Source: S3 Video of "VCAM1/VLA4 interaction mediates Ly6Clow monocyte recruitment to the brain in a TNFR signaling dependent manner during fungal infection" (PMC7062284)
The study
The authors use intravital microscopy through a craniotomy window in living, anaesthetised mice to study how monocytes interact with brain blood vessels after intravenous infection with the fungus Cryptococcus neoformans, and which molecules are involved.

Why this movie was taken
It is the infected example to set against movies of uninfected mice. The mouse is CX3CR1gfp/+, so GFP (green) is expressed under the CX3CR1 promoter, which the paper describes as predominantly active in monocytes. It was infected through the tail vein with 20x10^6 C. neoformans and imaged 24 h later. The field includes a brain postcapillary venule. Single panel, single green channel, which the methods say also picks up tissue autofluorescence; no separate vessel or fungus label is mentioned. 40x water-immersion lens, 1 frame per second, 30 frames; the printed clock runs from 0 to 29, read here as seconds. The scale bar is unlabelled in the frames; it is 10 µm in the matching figure, so probably 10 µm here.

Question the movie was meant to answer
How many GFP+ cells are in the venule of an infected mouse, where are they, and how do they behave over time?

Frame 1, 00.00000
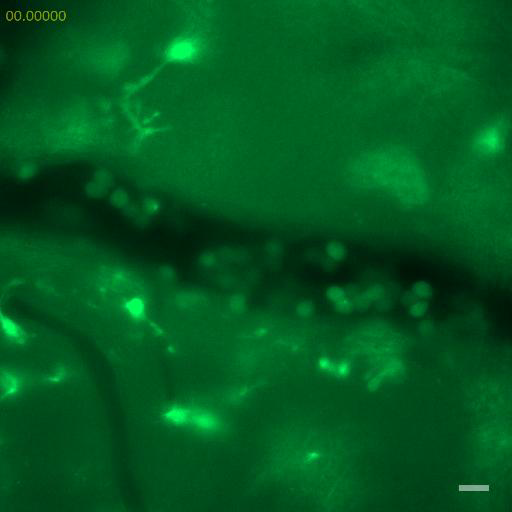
This is a living mouse brain, where a postcapillary venule, seen as a dark, GFP-poor channel roughly 25-30 µm wide (if the bar is 10 µm), drains blood through the tissue. Venules like this are the usual site where leukocytes leave the flow: selectins on activated endothelium let them tether and roll, then integrins binding ICAM-1 or VCAM-1 hold them. Resting brain endothelium supports little of this, so the experiment asks whether a day of bloodstream *Cryptococcus* infection has made the wall adhesive for monocytes.

The venule already holds many leukocytes: about 20 well-defined round GFP+ cells, plus at least ten dimmer, blurred bodies that are probably cells above or below focus. One group sits near the upper wall, more line the opposite wall farther along the vessel, and a blurred patch of them lies over the lumen. Their compact outlines, without streaks, suggest slow or arrested cells, probably monocytes, but one frame cannot separate adhesion from rolling. Because fungi are unlabelled and tissue autofluoresces, identity rests on GFP, shape and location.

Outside the vessel, brighter cells, one with a branched process, are probably microglia or perivascular macrophages, which also express CX3CR1 strongly. They should not be counted as recruited monocytes. A narrower dark vessel nearby shows no obvious GFP+ cells.

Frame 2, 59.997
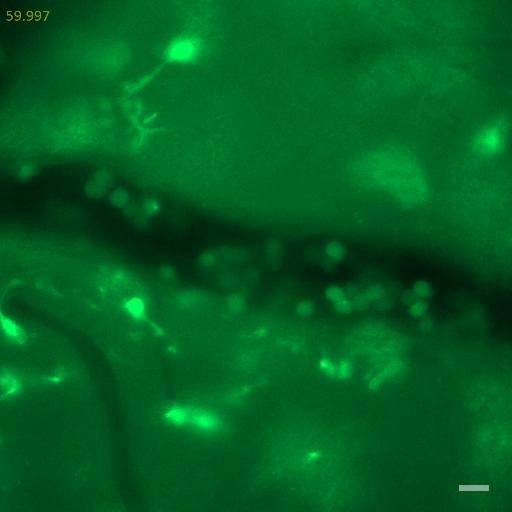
The GFP+ leukocytes, probably monocytes, are firmly attached to the venule rather than rolling, which settles the question left open earlier. The printed clock has advanced by 60, so if it counts seconds, about a minute has passed. Nearly every recognisable cell keeps its place, including the group by the upper wall, where one cell's bright spot identifies it as the same cell. At even 3 µm/s, rolling would have carried these cells out of view. One cell on the opposite wall has moved by about 1 µm along the vessel (if the bar is 10 µm), more than its neighbours, but two frames are too few to call that crawling.

Such arrest usually requires integrins bound to endothelial ligands, though the movie does not show which. The cells stay round, and none is seen crossing the wall.

Outside the vessel, the branched, probably microglial cell shows slightly altered fine branches. Living microglia do remodel their tips within a minute, but a small focus shift could look the same.

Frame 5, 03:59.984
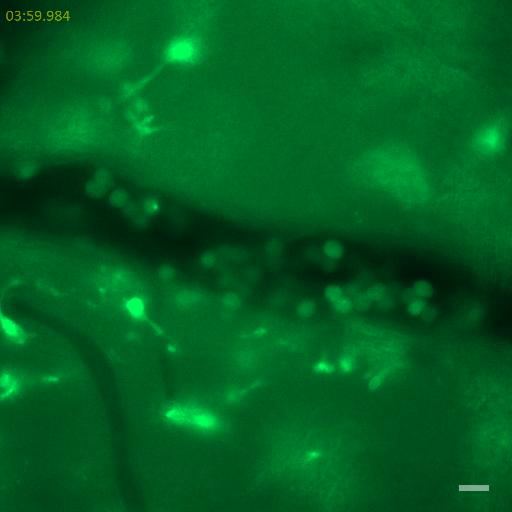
The monocyte-like cells remain firmly arrested on the venule wall. The clock reads minutes and seconds, so frames are about a minute apart, not a second, and most of these cells have now held for four minutes. The group by the upper wall and most of the cluster opposite keep their positions and round shape. Rolling cells would be gone, so lasting adhesion, probably integrin-based, resists the blood flow.

Two cells are exceptions. One faint cell beside the pair at the far end of the cluster creeps steadily about 3 µm closer to them (if the bar is 10 µm). Another, a round cell on the wall opposite the upper group, keeps going along the vessel in the direction it took in the first minute, by about 2 µm more. Steady motion of single cells beside fixed neighbours fits slow crawling better than drift. No cell is seen crossing the wall, though crossing often takes longer than this.

In the tissue, the branched, probably microglial cell progressively draws its spread tips into a compact tuft while its body stays put. This favours true process remodelling over the focus shift suggested earlier. Such surveillance also occurs in healthy brain, so it need not be a response to infection.

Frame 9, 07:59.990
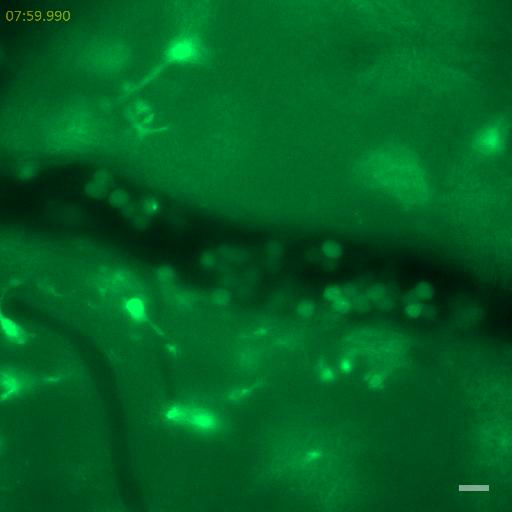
Most of the monocyte-like cells keep their grip on the venule for a further four minutes, eight in all, while one keeps crawling. The round cell on the wall opposite the upper group, already on the move from the start, travels along the vessel toward the fainter cell beside it, covering about 3 µm, or roughly 0.8 µm per minute (if the bar is 10 µm), while its neighbours stay nearly put. It probably makes and releases integrin contacts in turn. Patrolling monocytes in venules of other organs crawl at about 9-17 µm per minute [PMC5742122], ten or more times faster, so this is closer to creeping in place. Flow direction is not visible, so whether it moves with or against the blood is unknown. No cell clearly detaches, arrives or crosses the wall.

Outside the vessel, the branched, probably microglial cell reopens its tuft into loops and pushes out one branch by about 3 µm, so the earlier gathering was reversible. A bright doublet nearer the venule also rearranges, probably more process remodelling.

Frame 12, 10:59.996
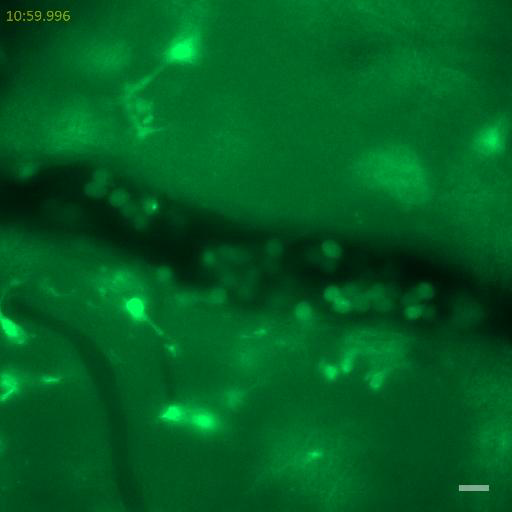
Adhesion continues to hold most of the monocyte-like cells, now for eleven minutes, while two cells on the wall opposite the upper group creep slowly. One moves about 1.5 µm along the wall toward a fainter neighbour. The other shifts about 1.3 µm away from the nearby pair and toward the vessel's outer edge (if the bar is 10 µm). Both advance at about 0.5 µm per minute or less while adjacent cells stay put, which fits local crawling on renewed contacts better than movement of the whole tissue. The second cell's direction might suggest probing of the wall, but it stays round, with no sign of squeezing through.

In the tissue, a slender process, probably microglial, loses the bright swelling along its length: the swelling slips back about 4 µm toward the large bright cell and spreads into a rounded tuft. The thinner far part fades but remains as a faint line, so cytoplasm has probably shifted back within the process, or part has left focus, rather than the whole process withdrawing. The branched cell also reshapes, forming a visible arm between its main process and its looped tuft while a side tip shortens. Neither change shows contact with the arrested cells.

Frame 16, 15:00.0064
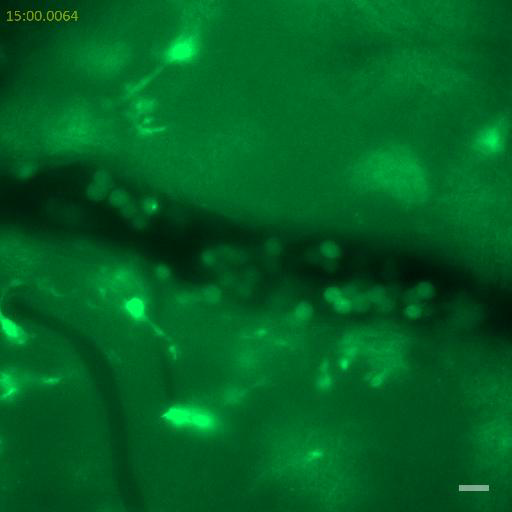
The venule wall still holds nearly all of the monocyte-like cells at fifteen minutes, so the adhesion is durable. The cell creeping along the wall opposite the upper group keeps going in the same direction but more slowly, covering only about 1.4 µm, or 0.3-0.4 µm per minute (if the bar is 10 µm), and nears its fainter neighbour, which stays put. Such persistence suggests active crawling on renewed contacts rather than drift. The cell that had edged away from the nearby pair has stopped, which weakens my suggestion that it was probing the wall. At the far end of the cluster, the faint cell that had crept up to its pair grows steadily dimmer without moving away. A gradual fade suits sinking out of focus, behind or beside the pair, better than sudden release, and it does not show crossing. No cell clearly arrives.

In the tissue, the probable microglia keep remodelling. One process tip below the vessel swings and stretches about 3 µm away from the venule. The branched cell loses the arm joining its tuft, through retraction or a focus change. The two lobes of the bright doublet draw closer until they almost merge. None of this is visibly directed at the arrested cells.

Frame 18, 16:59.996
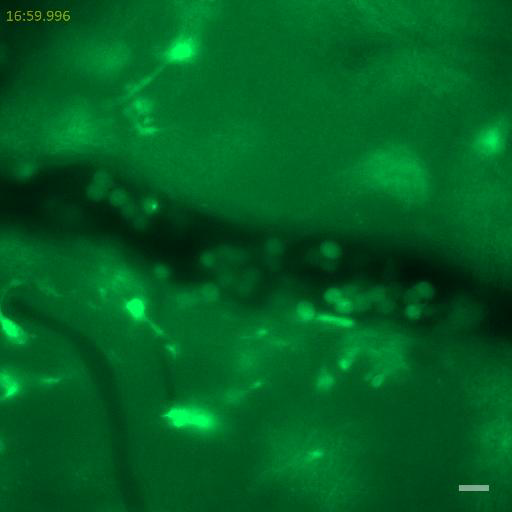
A new GFP+ body appears along the venule's lower margin, beside the round cell at the end of the cluster and just outside the nearby pair. Absent at 16 minutes, it is a bright rod about 12 µm long and 2-3 µm wide at 17 (if the bar is 10 µm). It may be a monocyte squeezed into a narrow adjoining capillary or stretched along the wall, though a fast microglial process or a cell moving into focus could look similar. Its appearance within a minute leaves its route unseen. It does not show a cell crossing the wall, since the round neighbours all remain in place.

Adhesion otherwise holds, and the persistent creeper advances about another 1 µm in two minutes, so its slow crawl continues as it closes on its fainter neighbour.

In the tissue, a probably microglial process near the bright doublet gains a distinct tip, through extension or refocusing, while the tip below the vessel becomes more compact.

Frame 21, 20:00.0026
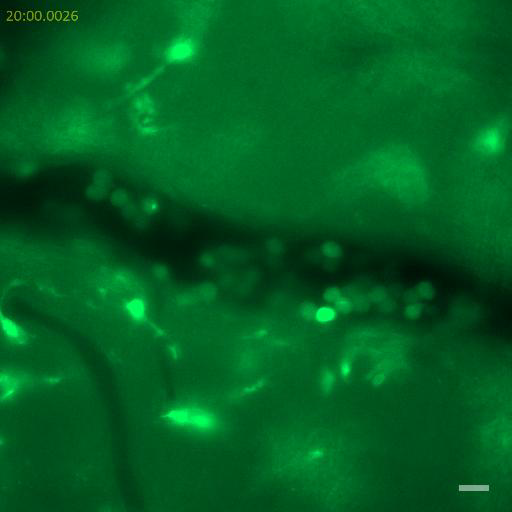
The elongated GFP+ newcomer rounds up and becomes part of the group at the venule margin. Over three minutes it shortens steadily from about 12 µm to 6-7 µm and thickens from 2-3 to about 5 µm (if the bar is 10 µm), its far end drawing in while the end beside the round neighbour stays nearly put. It also brightens as it shortens, as expected if the same cytoplasmic GFP is packed into a thicker body. This makes a whole cell, probably a monocyte, far likelier than the microglial process I considered. It may be recovering from being squeezed through a narrow vessel, as its cortex and stretched cytoskeleton relax. Active crawling could look similar, and it does not show exit into the brain.

Most other monocyte-like cells stay arrested, while the slow creeper opposite the upper group gains about another 1 µm. The newcomer's round neighbour dims but persists, perhaps through focus.

In the tissue, the branched cell's tuft forms loops again, and the process near the doublet becomes thin and continuous, consistent with ongoing microglial remodelling.

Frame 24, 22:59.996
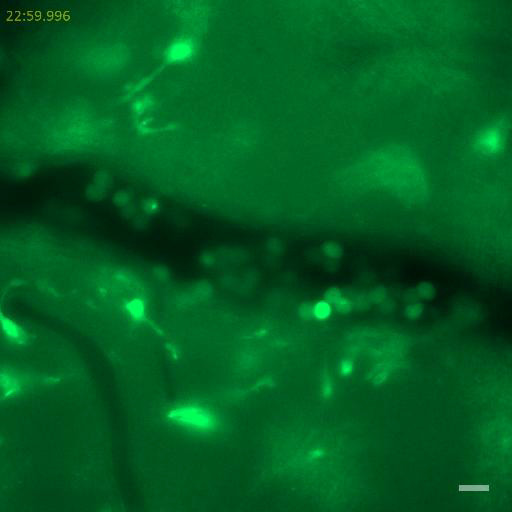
The elongated newcomer finishes rounding and settles into the adherent group. In three minutes it goes from a slightly oval body to a near-perfect sphere about 5.5-6 µm across, while its centre shifts roughly 1.5-2 µm toward the lumen (if the bar is 10 µm). It now fills the gap between the dim round cell and the pair, and the dim cell is displaced slightly, perhaps nudged aside. Movement toward the lumen fits a cell emerging from a side capillary into the venule, and argues against it leaving for the brain, though the capillary itself is not visible. Its GFP stays far brighter than its neighbours'. In mice, patrolling Ly6C-low monocytes express more CX3CR1 than Ly6C-high ones, so it may belong to that subset, but better focus could contribute.

Most other monocyte-like cells remain arrested at 23 minutes. The faint cell beside the far pair has faded almost from view. In the upper group, one round cell begins to draw in the side facing the rest of the group's outer pair, by about 1 µm.

In the tissue, the branched, probably microglial cell opens its looped tuft into a hook and extends a fine arm about 3 µm, while the bright doublet merges into one continuous body. A faint GFP+ strand is becoming visible along the venule's outer margin, between a hazy, probably microglial patch and a blurred GFP+ body farther along. It may be a process reaching along the vessel or a structure coming into focus.

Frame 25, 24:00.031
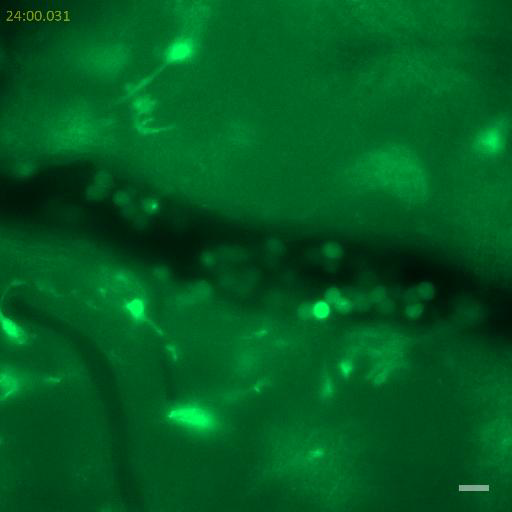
The newcomer keeps its round shape and behaves much like a passively held cell. Over this minute its centre moves by only about 0.3 µm (if the bar is 10 µm), so its rounding is over and its inward shift has slowed, though not clearly stopped. A cell preparing to crawl or cross the wall would usually flatten and polarise, and it does neither. Adhesion to the wall or neighbours probably holds it, although one quiet minute cannot exclude simple lodging. This pause gives no support to my suggestion that it is a patrolling cell, and its brightness alone cannot identify the subset.

The bright-spotted cell of the upper group and most cells opposite stay in place, extending their arrest to 24 minutes. The upper-group cell that had begun to draw in on one side stays slightly smaller than before, a change too small to interpret yet.

In the tissue, the process beside the merged bright body draws in its blunt tip by roughly 2-3 µm and forms a small forked end. The branched cell's tuft becomes more compact near its stem, while its hook narrows, consistent with continued microglial remodelling.

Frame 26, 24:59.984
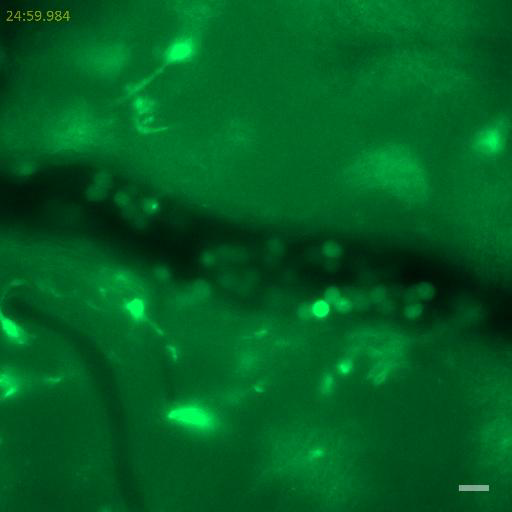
The arrested monocyte-like cells keep their grip on the venule for another minute, now 25 in all, and none clearly detaches or arrives. The newcomer stays round and bright, and its centre edges a further 0.4-0.5 µm toward the lumen (if the bar is 10 µm) while the dim cell and the pair beside it barely move. A step this small could be settling of a loosely held cell in flow or a slight change in its contacts, and its round shape gives no sign of crawling.

In the upper group, the round cell that had been drawing in one side becomes a little narrower again, while the bright-spotted cell next to it has not moved. This selective shrinkage argues against a general focus change. It could be a cell tilting or sinking, or the start of spreading against the wall.

In the tissue beneath the newcomer, a tapered GFP+ process, probably microglial, loses its pointed end and becomes a shorter, blunter body, while the bright body beside it becomes more compact. The branched cell's tuft and hook now form a continuous C-shaped loop. Both fit ongoing process remodelling, although tips leaving focus could add to the apparent shortening, and neither is directed at the arrested cells.

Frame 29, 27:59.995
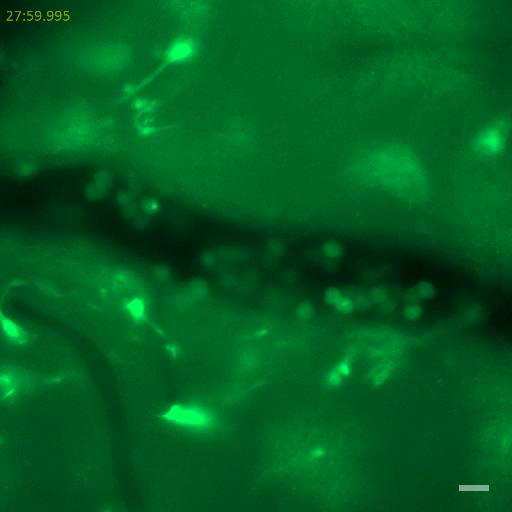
The newcomer leaves the venule wall, the first clear detachment in this movie. At 26 minutes it is still round and bright, about 0.7 µm farther toward the lumen (if the bar is 10 µm), its largest step in the last few minutes; by 27 it is gone, leaving an empty gap. No equally bright cell or blur remains nearby, so blood flow probably carried it away within that minute, although a move out of focus cannot be fully excluded. Its stay of about ten minutes suggests weak adhesion or lodging, and its inward drift now looks like gradual loosening. The dim round neighbour is distinct again in almost the same place, and it, the pair and most other cells hold on, so this release is selective.

A second change occurs in the upper group. The round cell that had been narrowing shrinks further and dims, while a new GFP haze builds up about 5-7 µm away, between it and the venule margin. The neighbouring bright-spotted cell is unchanged. Cell material may be moving toward or under the wall, as in spreading or early crossing, but without a wall label or depth a second cell drifting into focus is equally possible.

In the tissue, two bright bodies beneath the gap draw together, and the large bright cell sharpens one end into a point, probably more microglial or macrophage remodelling.

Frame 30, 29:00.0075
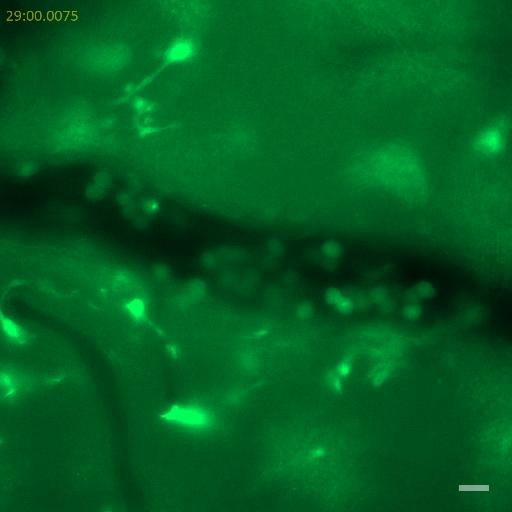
The venule wall still holds nearly all the monocyte-like cells at 29 minutes. The dim round cell, the pair and the bright-spotted cell of the upper group have not measurably moved since the last frame. The newcomer's place beside the pair stays empty, and no matching bright cell reappears, which strengthens the view that blood flow carried it away. The shrinking upper-group cell stays small, and the haze between it and the venule margin brightens slightly, so that change is still in progress when the movie ends.

Over the whole movie, most of about 20 well-defined GFP+ cells stay arrested, a few creep by micrometres, one arrives and leaves, and one may be spreading toward the wall, though no crossing is clearly seen. That pattern fits sustained adhesion, probably integrin-based, but the molecules and any dependence on infection need blocking experiments and the uninfected movies. Crossing may simply take longer than half an hour.

In the tissue beneath the gap, the lower of the two bright bodies narrows and sends a pointed tip about 2 µm away from the venule (if the bar is 10 µm), while its partner stays put, so their drawing together was transient. Elsewhere the faint strand along the venule's outer margin is now clear, running roughly 20 µm from the hazy, probably microglial patch to a blurred GFP+ body. It may be a microglial process lying along the vessel, but what it contacts cannot be told from one plane.

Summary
This brain postcapillary venule, 24 h after *Cryptococcus* infection, holds about 20 well-defined round GFP+ cells, probably monocytes, plus at least ten blurred ones, and most stay arrested for the full 29 minutes of the printed clock. Rolling cells would have left within one frame, so the wall grips them against flow, probably through integrins binding endothelial ligands, which the movie does not show.

Adhesion is not uniform. One cell on the wall opposite the upper group creeps toward a fainter neighbour throughout, about 14 µm in all (if the bar is 10 µm), slowing from roughly 0.8-1 to 0.4 µm per minute. Another GFP+ body appears at 17 min as a 12 µm rod, rounds up by 23 min, drifts toward the lumen and is gone by 27 min, probably carried off by flow. From about 20 min one upper-group cell shrinks, and from 26 min a GFP haze grows between it and the vessel margin, which may be spreading or early crossing. No crossing is clearly shown.

In the tissue, probable microglia keep remodelling their processes. After 17 min a faint strand about 20 µm long emerges along the venule's outer margin, perhaps a process following the vessel.

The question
About 20 well-defined GFP+ cells, and 30 or more bodies if blurred ones count, occupy the venule from the first frame (0 min) to the last (29 min). They lie along both walls, singly and in groups, with a blurred patch over the lumen that may be attached above or below focus. Most stay put; a few creep, one faint cell fades from view by about 23 min, and one arrives at 17 min and leaves by 27 min. By comparison, the study's first uninfected movie follows a single GFP+ cell, which crawls at nearly 3 µm per minute. The movie answers number, place and behaviour clearly for focused cells, but only partly overall: one-minute intervals miss fast rolling, and monocyte identity, infection dependence and molecules need other data. In a companion infected movie, wall-bound cells fall from about 50 to about 20 within some three minutes when VLA-4 antibody is given, which points to that integrin.

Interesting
First, the rod that becomes a sphere between 17 and 23 min may be a cell recovering its shape after squeezing through a capillary, then lodging briefly. Another movie of the study shows a monocyte taking a rod shape in a capillary, and a CCR2-reporter movie shows a similar rod appear within about 5 s beside cells on a venule wall. I am fairly confident it is one whole cell, but unsure of its route. A plasma dye, faster z-stacks and Ly6C labelling would test the route and subset.

Second, the upper-group cell shrinks while a similar amount of GFP appears 5-7 µm away at the vessel margin, and its neighbours do not change. That could be a monocyte spreading or starting to cross. Confidence is low, since a second cell may have drifted into focus. Z-stacks with a labelled vessel wall, followed for an hour, would test it.

Third, one cell creeps steadily at about 0.5 µm per minute while neighbours stay fixed, far slower than patrolling in venules elsewhere, about 9-17 µm per minute [PMC5742122]. I am fairly confident it is the same cell throughout. Firm integrin adhesion may be holding it back; partial blockade of LFA-1, Mac-1 or VLA-4 should show whether it speeds up or lets go.

Fourth, the strand beside the venule may be microglial. In other work microglia move to and enwrap capillaries that hold *Cryptococcus* [PMC12904584], but fungi are unlabelled here, so confidence is low. Labelling fungi, vessel and microglia together would test it.

